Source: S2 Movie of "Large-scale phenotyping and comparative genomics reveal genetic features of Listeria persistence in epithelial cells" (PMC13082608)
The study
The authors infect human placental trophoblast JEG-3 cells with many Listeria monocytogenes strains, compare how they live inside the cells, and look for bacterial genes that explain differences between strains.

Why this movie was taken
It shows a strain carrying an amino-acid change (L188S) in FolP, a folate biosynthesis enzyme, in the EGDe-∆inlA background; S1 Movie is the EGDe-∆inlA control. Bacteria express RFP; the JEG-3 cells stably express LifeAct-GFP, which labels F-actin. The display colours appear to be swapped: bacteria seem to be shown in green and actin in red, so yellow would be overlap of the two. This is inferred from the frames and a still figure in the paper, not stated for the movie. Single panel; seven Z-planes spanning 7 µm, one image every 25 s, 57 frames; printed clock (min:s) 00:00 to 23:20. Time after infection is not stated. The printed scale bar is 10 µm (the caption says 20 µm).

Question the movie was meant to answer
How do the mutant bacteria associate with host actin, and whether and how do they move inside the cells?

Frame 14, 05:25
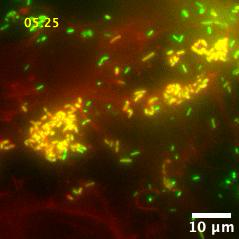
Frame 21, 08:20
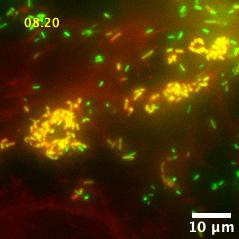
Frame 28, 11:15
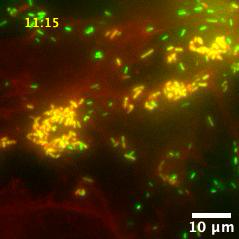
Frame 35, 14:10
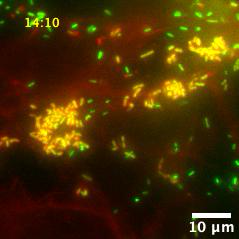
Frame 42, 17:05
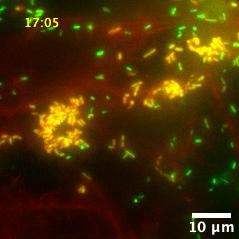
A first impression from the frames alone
Cavities open and close inside separate coated microcolonies. Seen: the largest microcolony is nearly filled at the start. A clear gap appears by 05:00-05:25, widens into a ring by about 08:20, opens to one side by 11:15 and narrows by about 20:00. Over an overlapping period the far microcolony shows a neat ring at its near edge (about 05:50-08:20) that loosens into a hook and later closes. The round microcolony loses its darker centre by about 11:15. Inference: packing alone does not readily explain holes that open and shut. Rods could be displaced by a swelling host vacuole or other compartment, could line a large vacuole, or could be pulled outward by an actin mesh that later contracts. Similar timing in the two colonies might reflect one host-wide event such as osmotic, light or contractile stress. A simpler reading is a dome-shaped colony flattening or tilting through the imaged slab.

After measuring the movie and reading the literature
A gap in one Listeria clump widens, stays
In one movie, a gap already present in the largest clump of actin-coated Listeria widens as the neighbouring bacteria part by about half a micrometre and then stays open, while a second clump gains a loop and a third loses its dark centre, so a shared opening-and-closing event is not supported.

In this movie actin-coated folP-mutant Listeria form dense clumps in placental cells. The first reader saw a cavity open and close in the largest clump, with related changes in two others, and suggested a vacuole, an actin mesh or one host-wide event. The cause cannot be tested here: there are no separate planes, no membrane marker and no perturbation.

The change is real but narrower than described. The largest clump already has a gap in frame 1. At one threshold its area rises from 6.4 to 15.1 µm² by frame 14, peaks near 17-18, dips and ends at 15.9. At a lower threshold there is no sustained rise, and gap brightness relative to the rim stays near one half. A local-contrast measure gives a widest rod-free disc growing from 2.6 to about 3.1 µm, with no closure. The far clump gains a loop that partly closes at some thresholds; the round clump loses its dark centre by frames 25-28. Thus 2 of 3 open, 1 of 3 closes over overlapping frames, and only 1 of 3 opens then partly closes.

Rods near the largest gap truly part in plane: 6 tracked points move out by 0.49 µm between frames 6 and 25, or 11 points by 0.35 µm with denser seeding. Around 290 other centres in the same clump the largest value was 0.39 µm and the 95th percentile 0.20. That speaks against background motion alone, although the centre was picked after seeing the gap. Outer rods do not move out and fitted clump area stays within about 4%. Blurring a late frame makes the gap smaller, while the movie grows less sharp, so defocus alone has the wrong sign. Tilt remains possible, because haze well above the outside level fills the gap.

My reading is local rearrangement of loosely packed rods, separately in each clump. That it is passive is inference. A small compartment expanding inside one clump remains possible, at about one in nine.

The control movie has no compact coated clump, so repetition is not testable. The paper calls the clumps immobile, and Fig 5I appears to show this field with the gap and ring uncommented; S3, S4 and S6 do not show this experiment. ActA-driven aggregation is known outside cells. What remains is a small qualification: in this field, clumps called immobile still rearrange internally.

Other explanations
1) A host vacuole or other compartment locally parting rods, about 12%. For: local outward parting, stronger than at 290 other centres. Against: irregular slit-like outline, no rim displacement, parted rods stay parted, no marker. 2) Tilt, flattening or depth change as the main cause, about 8%. For: haze, falling sharpness, one projected panel only. Against: pure defocus has the wrong sign, since artificially blurring frame 25 shrinks the gap from 17.2 to 13.4 (1 px) and 7.0 µm² (2 px) while the real movie becomes less sharp as the gap persists; in-plane parting is tracked. Artificial blur does not test tilt. 3) Actin-mesh pulling or contraction, about 6%. For: rods are actin coated. Against: no actin cable or ring seen by eye around the gap; no perturbation. 4) One shared event, about 2%. Against: opposite direction in 1 of 3 clumps; three clumps are too few to test timing.

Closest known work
Nearest opened: PMC13082608 (passages), same clumps, called immobile; left as new is only that one clump's internal gap widens and neighbouring clumps rearrange. PMC3561219 (opened, passages): ActA-ActA contact aggregates Listeria in vitro and in gut lumen, not reported in infected tissues; no internal gaps in the passages read. PMC5708623 (opened, passages): Listeria in JEG-3 cells in LAMP1 vacuoles after losing ActA; these rods are actin coated, so probably cytosolic (inference). PMC5856753 (abstract only): rod rearrangement shapes E. coli and P. aeruginosa microcolonies. PMC10746223 (abstract only): biofilm dispersion leaves central voids; no escape of rods was shown here. Six searches gave no report of gaps opening in intracellular Listeria clumps.

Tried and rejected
Defocus alone was tested by blurring and rejected as the main cause; this went against my earlier weight on optics. Radial motion around other centres was tested; it went against treating the parting as ordinary background motion. Single-threshold gap area was rejected as decisive. First boxes for round and far clumps missed and were replaced. The dark-point follower slipped off the round clump and possibly the far loop; unused. Two of three reference rods were seeded on background and are unused; the third kept 86-106 grey levels, so gave no sign of focus loss there. In S1 the measured group changes identity and size, so its values are weak.

